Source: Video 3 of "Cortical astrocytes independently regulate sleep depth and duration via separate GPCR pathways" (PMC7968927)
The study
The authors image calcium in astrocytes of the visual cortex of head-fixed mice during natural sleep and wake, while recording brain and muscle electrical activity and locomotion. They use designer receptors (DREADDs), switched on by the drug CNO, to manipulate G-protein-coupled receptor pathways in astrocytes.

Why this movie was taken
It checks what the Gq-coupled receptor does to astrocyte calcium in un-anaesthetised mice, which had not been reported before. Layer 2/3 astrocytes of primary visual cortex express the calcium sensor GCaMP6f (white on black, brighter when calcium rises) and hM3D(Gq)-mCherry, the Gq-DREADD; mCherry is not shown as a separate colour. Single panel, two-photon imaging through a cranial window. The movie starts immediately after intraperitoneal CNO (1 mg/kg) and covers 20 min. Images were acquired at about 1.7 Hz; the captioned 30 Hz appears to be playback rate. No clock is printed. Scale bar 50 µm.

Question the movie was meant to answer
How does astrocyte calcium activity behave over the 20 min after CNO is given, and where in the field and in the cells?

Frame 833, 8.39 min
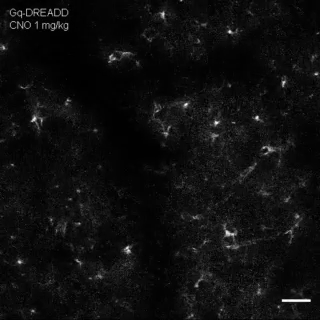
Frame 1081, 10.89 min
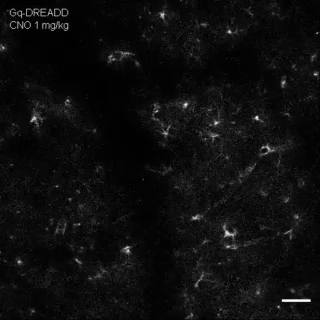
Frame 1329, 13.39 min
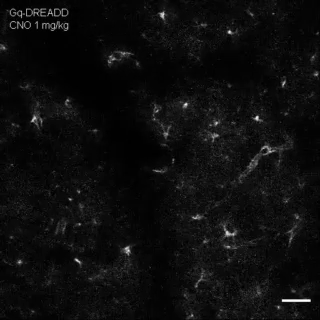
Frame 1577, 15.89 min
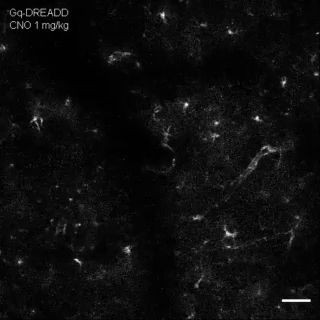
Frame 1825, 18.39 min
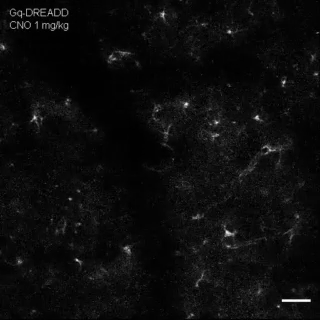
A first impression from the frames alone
Silent cells are not dark: somata and branches seem to rest above the early quiet level, more so than fine processes. Frames: at 0.56 min the small stubby soma above the capillary and other bodies are very faint; the same soma is clearly bright from about 2 min to 20 min without flares, while the fine processes around it return closer to the dim level. Inference: fluctuations and mean level may separate, with a lasting, soma-weighted calcium plateau and no events. An analysis that counts only events would call this low calcium, whereas a mean-intensity analysis would call it raised. A limit is that the late plane differs from the 0.56 min plane for several cells, so part of the difference may be focal.

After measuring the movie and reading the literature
Silent astrocytes stay bright: already plotted by authors
After the activating drug the astrocytes in this movie stop flickering, yet all 16 cell bodies measured stay brighter than in the first quiet minute; the paper already reports raised fluorescence without events, though not the bias towards cell bodies seen here.

Activating a Gq-coupled receptor should make astrocytes more active. Here they flare for about seven minutes and stop. The first reader asked whether the quiet cells are really low in calcium.

The decisive tests cannot be run: there is no pre-CNO recording, no mCherry channel and no focus stack. One test, whether the imaged plane is the same early and late, came out unfavourably or ambiguously: corrected correlation of dark structure is 0.86 against 0.97-0.99 in controls, and less well matched objects show bigger rises.

Within those limits the brightness is real. All 16 of 16 hand-picked cell bodies end above the quiet level of 0.25-0.75 min, including 4 of 4 with a well-preserved image. Bright pixels fluctuate by about 4% late, against 19% during flaring. The same measurement finds quiet levels stable within 5% in 2 of 2 control movies.

The size depends on the reference. The early quiet level is a trough after a flare at movie start. Against the mean of the first 1.7 min, 14 of 16 somata but only 3 of 16 surrounding rings are raised; against the opening flare, 9 of 16 somata. Pixels bright only early do not rise (x0.95), and the late level falls by about 15%.

Cell bodies keep more of the rise than fine tissue. Somata exceed their own rings in 16 of 16 cells late and 15 of 16 at 8-9 min. With masks from independent windows the brightest 1% holds x1.69 late and the dimmest quartile x1.11. But cells were chosen partly from late frames, and thin processes are diluted by out-of-focus light, so this is a fluorescence gradient, not a shown calcium gradient.

The main idea is in the paper. The authors measured somas and processes after CNO to compare fluorescence with event loss, found both raised, and suggested clamped calcium. Their figure covers one hour in three mice, shows a similar first-minute dip, and has processes at or above somas until about 35 min, against the weighting seen here; peak-normalised tiles do not remove the conflict. CNO without the receptor did not significantly change event rate in six mice, but fluorescence level is not plotted. A review repeats the silencing and cites an earlier plateau at the same dose.

Seen: bright, quiet somata in one field. Untested: calcium concentration, mechanism, and any other animal. Verdict: real, correctly suspected, already reported; the gradient is a weak single-movie lead that a depth-matched mCherry ratio or lifetime measurement with a pre-CNO baseline would settle.

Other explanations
1. Focal change. For: noise-corrected early-late correlation of dark structure 0.86 against 0.97-0.99 for late-late and control pairs, bright structure 0.77; rank r -0.64; early-only pixels x0.95. Against: 4 of 4 best-matched somata rise; parts of the capillary lining are bright at 0-0.1 min, dim at 0.25-0.75, bright later, though this does not exclude a brief plane shift; calcium redistribution also lowers these correlations. Sole cause 0.12; inflates individual cells 0.6.
2. Low reference after the opening flare. For: traces fall steeply from 0-0.1 to 0.25-0.5 min; with F0 = mean of 0-1.7 min, late dF/F is +0.38 in somata and about 0 in process tiles. Against: that window includes part of the opening flare and the drug response onset. Contributes 0.7.
3. Display gain or bleaching. A gain change would scale compartments alike, but the rise is graded; bleaching cannot raise signal but may explain the late fall. Cause of rise 0.03.
4. Soma weighting from out-of-focus dilution of thin processes, hand selection or sensor nonlinearity: 0.5; not testable without a structural channel.

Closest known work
Nearest: PMC7968927 (source, opened): same event silence with raised fluorescence in somas and processes. Left over: only the soma-weighted gradient in this one movie, which the pooled figure contradicts for about 35 min.
PMC10083367 (review, opened): cites the source for silencing and cites Bonder & McCarthy 2014 for plateaued cortical responses at 1 mg/kg CNO; that original was not found or read.
PMC8451082 (opened): hippocampal slices, Gq-DREADD raised events throughout 35 min CNO, no silencing; cell-body boxes.
PMC7068654 (opened): higher resting Ca2+ goes with smaller transients; baseline does not correlate with local volume fraction; no DREADD.
PMC12490766 (opened): cortical H1R; no Gq-DREADD match in passages read.

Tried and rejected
Masks from the late or early image alone: selection-biased (x2.45 against x1.60); replaced by independent windows. Peak-normalised process tiles, approximating the authors' method: somata 0.26, tiles 0.05 late, so normalisation does not reconcile this movie with the published order. xy drift and saturation rejected. Plane-change test on dark structures: came out against a fixed plane or mixed with calcium change, so inconclusive. Flare reference 0-0.1 min: only 9 of 16 somata above it; unsuitable as baseline. A guessed id for Bonder & McCarthy was a different paper.

